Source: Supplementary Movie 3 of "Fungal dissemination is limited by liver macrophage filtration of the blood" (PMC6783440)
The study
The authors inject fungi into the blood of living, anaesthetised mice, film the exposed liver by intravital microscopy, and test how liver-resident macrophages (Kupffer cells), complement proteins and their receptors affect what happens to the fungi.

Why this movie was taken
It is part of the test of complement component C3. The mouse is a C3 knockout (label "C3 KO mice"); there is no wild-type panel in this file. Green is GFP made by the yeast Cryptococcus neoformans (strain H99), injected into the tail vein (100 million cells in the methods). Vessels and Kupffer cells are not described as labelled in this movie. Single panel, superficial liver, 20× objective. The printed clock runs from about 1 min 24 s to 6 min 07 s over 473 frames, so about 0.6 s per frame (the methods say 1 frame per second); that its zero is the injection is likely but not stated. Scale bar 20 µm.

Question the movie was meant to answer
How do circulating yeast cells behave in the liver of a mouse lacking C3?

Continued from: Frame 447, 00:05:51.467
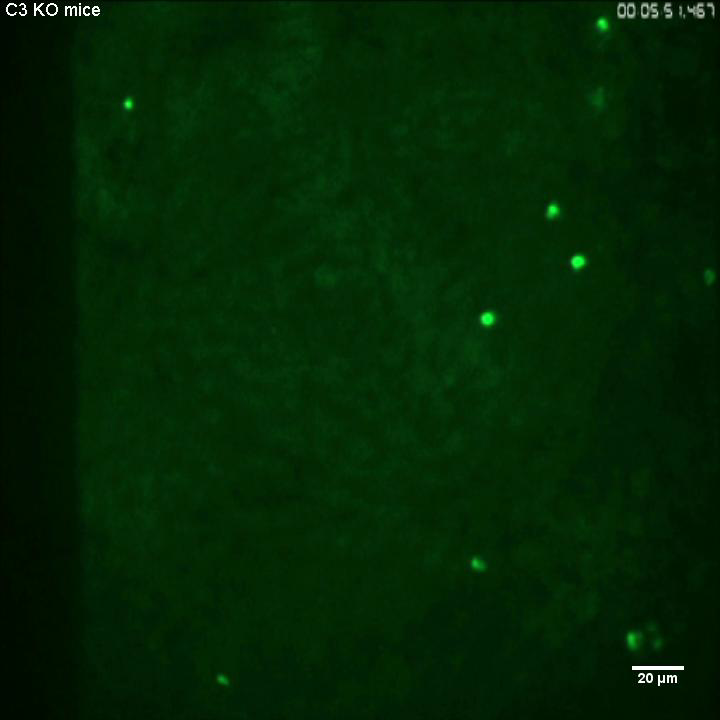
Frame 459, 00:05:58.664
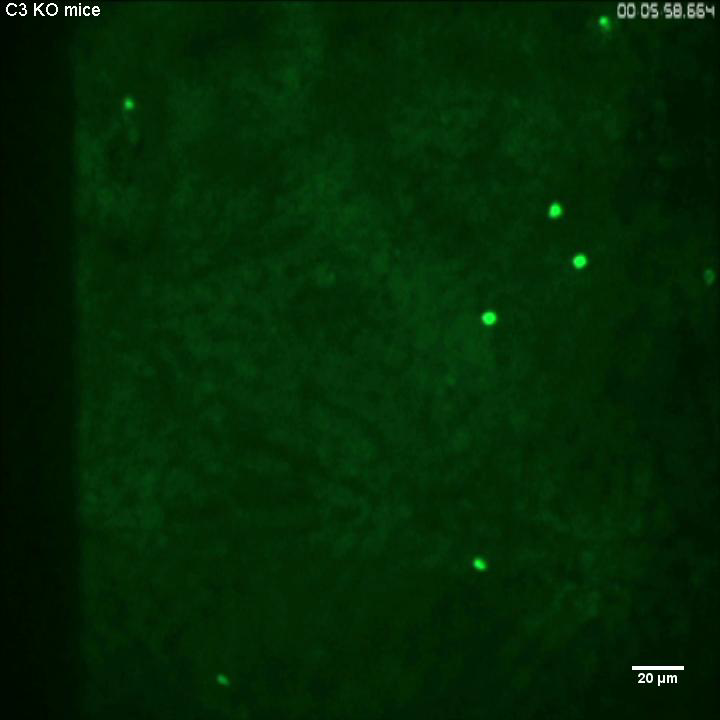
Another fairly long hold in the C3-deficient sinusoids fails abruptly. The yeast seen as three spots at the tissue margin was still in place at 5:53.3. It smeared to about 20 µm by 5:53.865, ran toward the same exit as the yeast that had passed it about 4 s earlier, and was gone by 5:56.265, having held for about 53 s. Its departure at roughly 30 µm/s is flow-driven and far too fast for a crawling leukocyte. All the spots went at once, as expected of a single yeast seen out of focus, and this argues against engulfment by a fixed Kupffer cell. Whether the earlier passer disturbed its hold is a guess.

A dim, deeper yeast at the upper tissue edge, lodged there since about 4:13, also faded between 5:52 and 5:54, released or sunk from focus. A second deep one, held since 4:37, faded more slowly. The other residents stayed, the first yeast for about 4 min 35 s. Several brightened as the tissue texture sharpened, so focus shifted rather than GFP rising, which probably also explains the slow fading of the deep cell.

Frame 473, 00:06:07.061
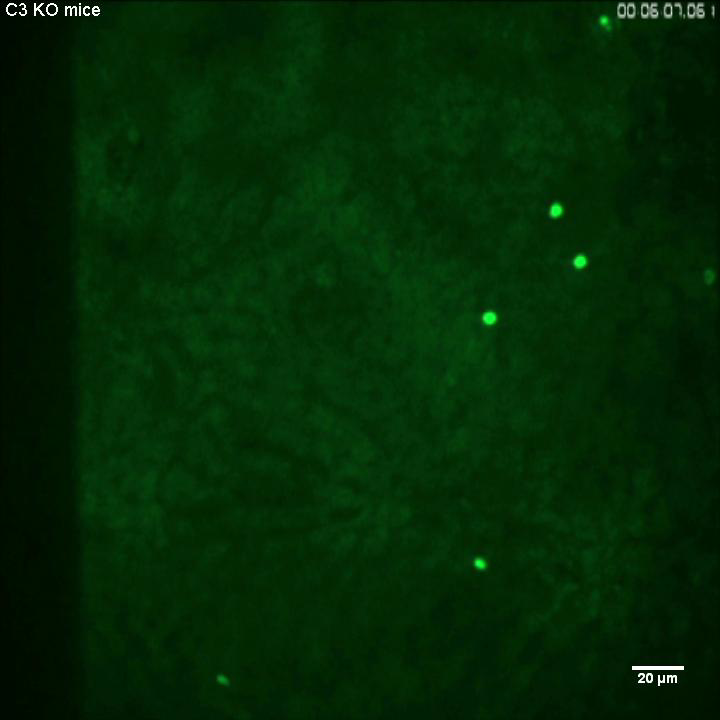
Flow frees the longest-held yeast in the C3-deficient sinusoids, and this time the release is visible stage by stage. The yeast near the upper tissue margin, present since the first frame, sat still until about 6:01.7, a hold of at least 4 min 38 s. It slipped about 1 µm by 6:02.9 and another 2.6 µm by 6:04.1 (about 2 µm/s), its outline becoming irregular. It then sped up step by step, at about 7 and then 16 µm/s, until by 6:05.9 it was a faint smear about 35 µm from its site, moving at some 35 µm/s, and it was gone 0.6 s later. Creeping and then running suits a jam easing past its tightest point, or weak contacts failing one after another; it argues against engulfment by a fixed macrophage.

Five other yeast did not move, the longest-held now for about 3.5 min. The two dim marks at the margins still do not follow the tissue and should not be counted. So without C3, yeast can still be retained for minutes, but many holds fail, including the longest. Whether the remaining ones are Kupffer-cell captures or tight wedges is unresolved, and whether retention is reduced needs wild-type data.

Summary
Blood carries yeast into liver sinusoids about as narrow as the cells, where flow competes with wall friction, tight spaces and any binding by Kupffer cells. Without C3, yeast cannot display the C3 fragments that CRIg and CR3 recognise. Here the C3-deficient liver passed, slowed, stopped and released yeast throughout. From 1:24 to 2:45, several yeast held while others moved through at roughly 6–30 µm/s; one braked from nearly 30 to under 1 µm/s and stayed. From 2:45 to 4:00, accumulation stalled as holds failed: one yeast let go after 84 s, relodged for 12.5 s and left. Around 4:08 one yeast crept at 2–4 µm/s and came to rest, while another stopped for about 5 s, ran and relodged. Later holds failed after about 27 s, 53 s (one yeast, at 5:53) and 3 min 50 s (a dim, deep yeast, at 5:45). At 6:02–6:06 the bright yeast of the first frame slipped and left after at least 4 min 38 s. Five yeast remained in focus at 6:07, against one at the start.

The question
Partly. In this C3-deficient liver, many yeast keep moving or stop only briefly, while a minority stay for minutes. Two bright yeast stopped by 2:45 are still held at 6:07. C3 is therefore not needed for yeast to stop, but many stops are reversible: of four yeast that held for over 3 min, two let go. The companion wild-type movie also shows sudden stops with some releases, so release is not peculiar to C3 loss. Its field kept at least five yeast for over 4 min, but it is one field, filmed longer and over a different window, so the pair cannot show that C3 loss reduces capture. Nor can this movie tell whether lasting holds are Kupffer-cell binding or wedging, because neither Kupffer cells nor vessels are labelled.

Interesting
1. Passing yeast ran by held ones at about 30 µm/s without dislodging them, near 4:38, 4:48 and 5:49. Either held yeast do not fill the vessel, which favours adhesion over a complete plug, or the others used a sinusoid at another depth (sure of the movement, low confidence in the cause). Label endothelium and Kupffer cells and image in depth.

2. The two dim signals present from first frame to last are probably not yeast: they stayed fixed while the tissue crept about 1–2 µm beneath them, and kept constant brightness through focus changes (high confidence). Counting them would overestimate durable retention. Image before injection, and add a cell-wall dye. The first bright yeast, by contrast, slipped about 5 µm relative to the tissue before its release.

3. Two of the lasting holds began with gradual braking, the yeast that stopped near 2:36 and the one that crept at 4:08 and stayed to the end. Slow braking may sometimes precede lasting retention (low confidence; few cells, and a third lasting hold began more abruptly). In zebrafish, cryptococci lodge according to size (PMC9022829), so compare yeast with size-matched inert beads, acapsular mutants, and mice depleted of Kupffer cells.

